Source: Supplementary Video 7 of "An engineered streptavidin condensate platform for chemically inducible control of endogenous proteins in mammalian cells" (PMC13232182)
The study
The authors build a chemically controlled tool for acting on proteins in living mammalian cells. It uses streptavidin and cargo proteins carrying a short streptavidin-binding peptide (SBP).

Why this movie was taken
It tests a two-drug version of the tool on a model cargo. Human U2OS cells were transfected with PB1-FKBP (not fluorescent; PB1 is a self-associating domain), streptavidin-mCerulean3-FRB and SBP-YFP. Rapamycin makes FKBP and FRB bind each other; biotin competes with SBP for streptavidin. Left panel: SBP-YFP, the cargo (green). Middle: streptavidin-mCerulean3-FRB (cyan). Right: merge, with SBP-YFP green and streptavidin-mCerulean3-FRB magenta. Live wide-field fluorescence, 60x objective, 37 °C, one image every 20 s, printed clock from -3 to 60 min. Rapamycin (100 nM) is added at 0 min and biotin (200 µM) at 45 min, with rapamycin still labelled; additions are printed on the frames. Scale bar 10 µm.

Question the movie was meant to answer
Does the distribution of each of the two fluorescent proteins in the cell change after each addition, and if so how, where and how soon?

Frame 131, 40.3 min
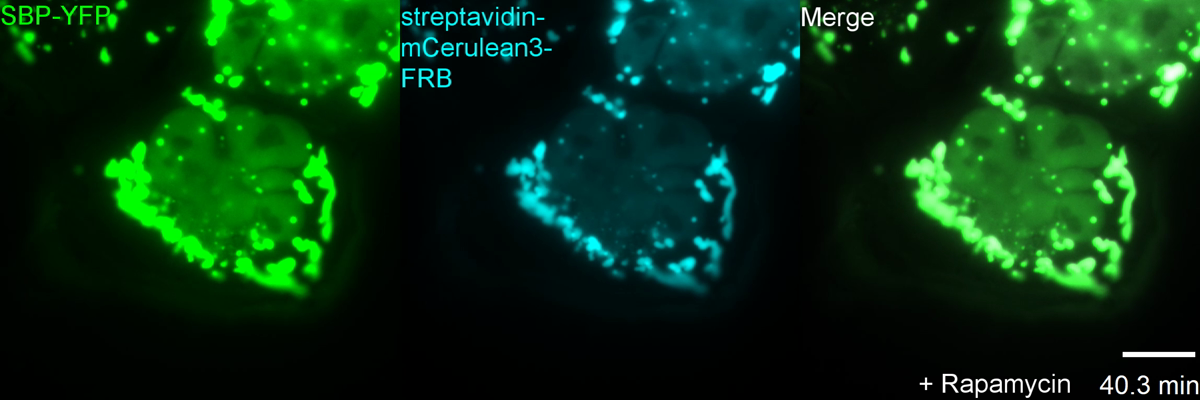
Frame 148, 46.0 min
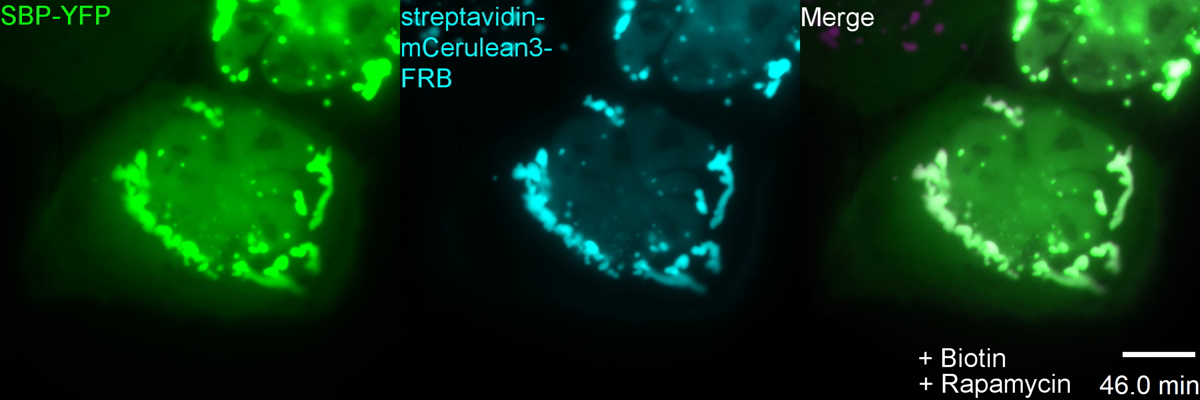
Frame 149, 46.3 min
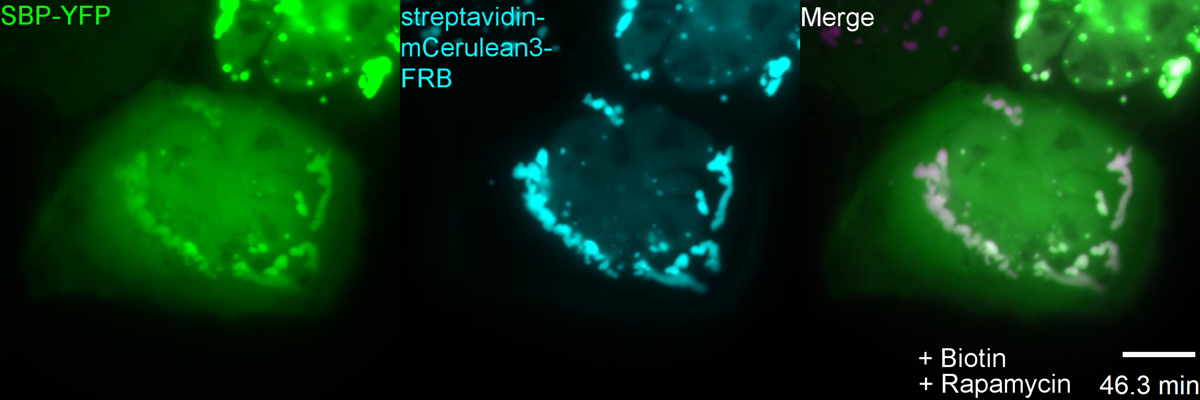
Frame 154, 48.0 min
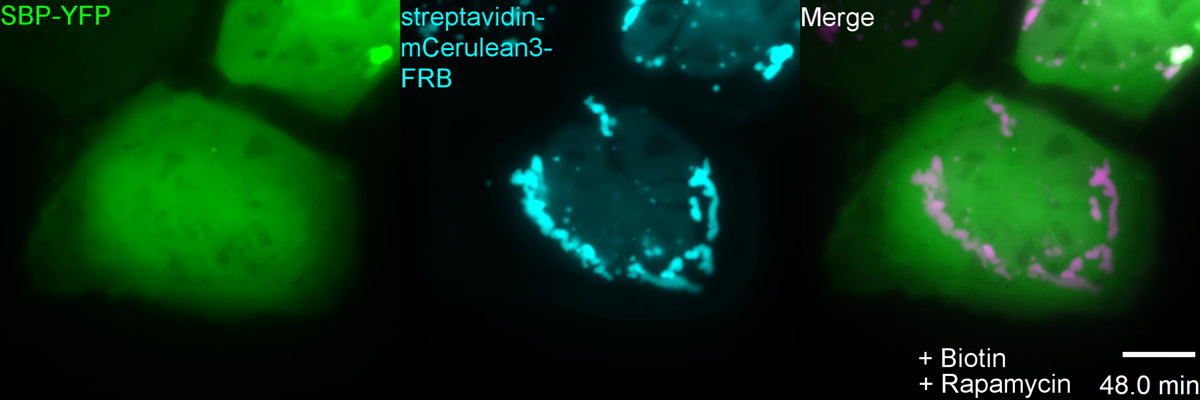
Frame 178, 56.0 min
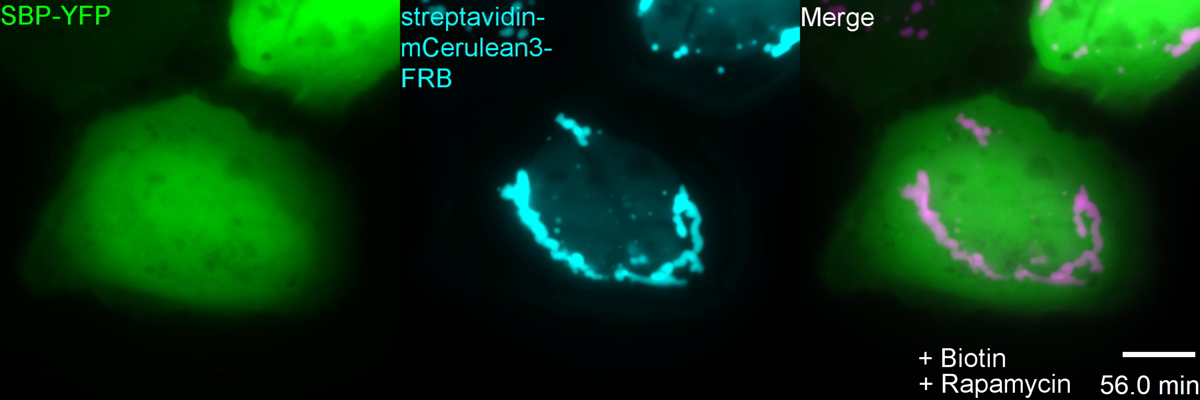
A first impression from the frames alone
Small nuclear-region puncta keep cargo longer than much larger cytoplasmic condensates. Seen: at 46.3 min the lower cell's large rim and chain bodies have already shifted to streptavidin-dominated signal in the merge, while several small puncta over the nuclei are still cargo-dominated. At 47.3 min the upper cell repeats this: a cytoplasmic cluster facing the lower cell has lost cargo, while small puncta along its nucleus still hold it. This breaks the simple rule in the notes that small bodies empty before large ones. Inference: these puncta may lie inside the nucleus, where the undepleted diffuse streptavidin pool would capture incoming biotin and supply SBP-YFP for rebinding, so local free streptavidin rather than body size would set the release time. Alternatives are a higher starting SBP-to-streptavidin ratio in these puncta, display saturation, or focus.

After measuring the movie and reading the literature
Puncta at nucleus empty later, one cell
After biotin was added, tiny cargo-filled dots at the nucleus of one of two cells stayed full about half a minute to a minute longer than several bigger bodies nearby; in the other cell the same impression came mainly from how the picture was coloured, and the cause is untested.

The cause of this finding could not be tested: biotin is invisible, there is no nuclear marker or depth, and the large bodies are clipped in YFP. What can be said is that the delay is real in one of two cells.

After biotin, streptavidin condensates lose their SBP-YFP within a few minutes. The first reader saw small puncta over nuclei holding cargo after larger bodies had emptied, and proposed that a nuclear streptavidin pool protects them.

In the lower cell the green puncta and pale large bodies are mostly display. YFP is clipped in large bodies, the merge draws streptavidin at about 0.63 of its scale, and the puncta look just as green one frame later, when their cargo is gone. Raw cargo per streptavidin is indeed higher in small bodies, but normalised to each body's own start the fractions left match (0.21, n=20; 0.22, n=7).

In the upper cell eight puncta at or over the nucleus keep a flat cargo signal until about 46.7 min and reach half at 47.3-47.85 min. Five larger cytoplasmic bodies at the left and lower edge reach half at 46.4-46.9 min by slope fits. The gap is 0.5-1 min, two to three frames; one body nearly overlaps by another method. The biggest cytoplasmic cluster, on the right, empties as late or later, so size order is only partly reversed.

My preferred account is slow biotin entry and consumption by streptavidin. The brighter cell empties later, and upper-cell half-times rise with distance from the edge (rho 0.51-0.57, n=15). However, depth and nuclear position coincide there, and in the lower cell normalised release does not follow edge distance; its left rim empties early although the mask places it deep. I therefore hold this at about 45%. A specifically nuclear delay remains possible: nuclear diffuse YFP rises late in the upper cell. The lower cell does not show it.

Nuclear location is also unproven. In Video 8, 4 of 15 puncta over the dynein-dark oval lack dynein, as intranuclear bodies would, but so do 3 of 71 elsewhere. Dynein-bearing puncta over the nucleus mostly empty within one frame, so overlying it is not enough.

Fig. 5 shows these cells but the paper reports only bulk release, with the nucleus excluded. The nearest known result is RUSH, where streptavidin load and slow biotin uptake delay release between cells. What is left is a within-cell timing difference in one cell. Unclipped confocal data with a nuclear marker would decide it.

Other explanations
1. The nucleus itself delays release through its streptavidin-SBP pool (first reader). About 20%. For: upper-cell puncta sit on or just inside the diffuse nuclear rim; nuclear diffuse YFP stays flat to frame 151 (97) then climbs 111, 124, 137, while cytoplasm near body 15 rises from frame 150 (51, 60, 70). Against: puncta over the equally visible pool in the lower cell show no normalised delay; local diffuse streptavidin does not predict release there (p=0.09 and 0.13, size-biased measure).

2. Display or clipping only. Lower cell: about 85% for the colour impression. Upper cell: about 7%, because unclipped puncta show the plateau.

3. Higher starting SBP:streptavidin ratio in puncta. About 8%. Upper body 15 starts at 1.61 by slope fit, like the puncta (mostly 1.3-1.65), yet leaves earlier. Clipping prevents this check for most large bodies, and aperture ratios in puncta range 1.15-3.3.

4. Body-to-body differences in condensate fluidity or contact, or focus and drift. The remaining 20%. Streptavidin signal persists while YFP falls, which argues against focus loss; dim puncta are noisy.

Location is a separate open question. In Video 8, 4 of 15 streptavidin puncta over the dynein-dark oval lack dynein (ratio <0.2), as intranuclear bodies would; but so do 3 of 71 elsewhere, and the oval boundary was chosen after seeing the data. Most puncta over the oval carry dynein and are probably cytoplasmic.

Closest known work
Nearest: PMC12708715 (opened by passages). In RUSH, high streptavidin hook delays SBP cargo release because most sites must fill first, and slow biotin uptake limits it. Same logic, but between cells and in the ER. Left as new: a within-cell timing difference between condensates, in 1 of 2 cells, cause untested.

PMC13232182 (source, opened): same system; bulk release only.

PMC12373509 (opened by passages): sharp recognition-driven fronts within DNA condensates in vitro; no cells, no biotin competition.

PMC12234719 (opened by passages): light-released condensates; kinetics by construct, no nuclear against cytoplasmic comparison in the passages read.

PMC13692045 (abstract opening only, a check, not opened): biotin-operated streptavidin trap; local timing not checked.

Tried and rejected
- Merge colour as a cargo measure: puncta stay green after emptying.
- Centre-minus-ring sigmoid fits: errors of many minutes for several bodies, and for body 15 they gave 47.20±0.44 min, inside the puncta range and against the delay. That tracking was unstable; frames 147 on were re-measured.
- Body 15 before frame 146: tracking failed.
- Left-right order of upper nuclear half-times: trend only (rho 0.5, p=0.17); all upper bodies rho 0.35, p=0.17.
- Edge-inward order in the lower cell: fails after normalisation.
- First upper-cell edge mask: unusable; replaced at three thresholds.

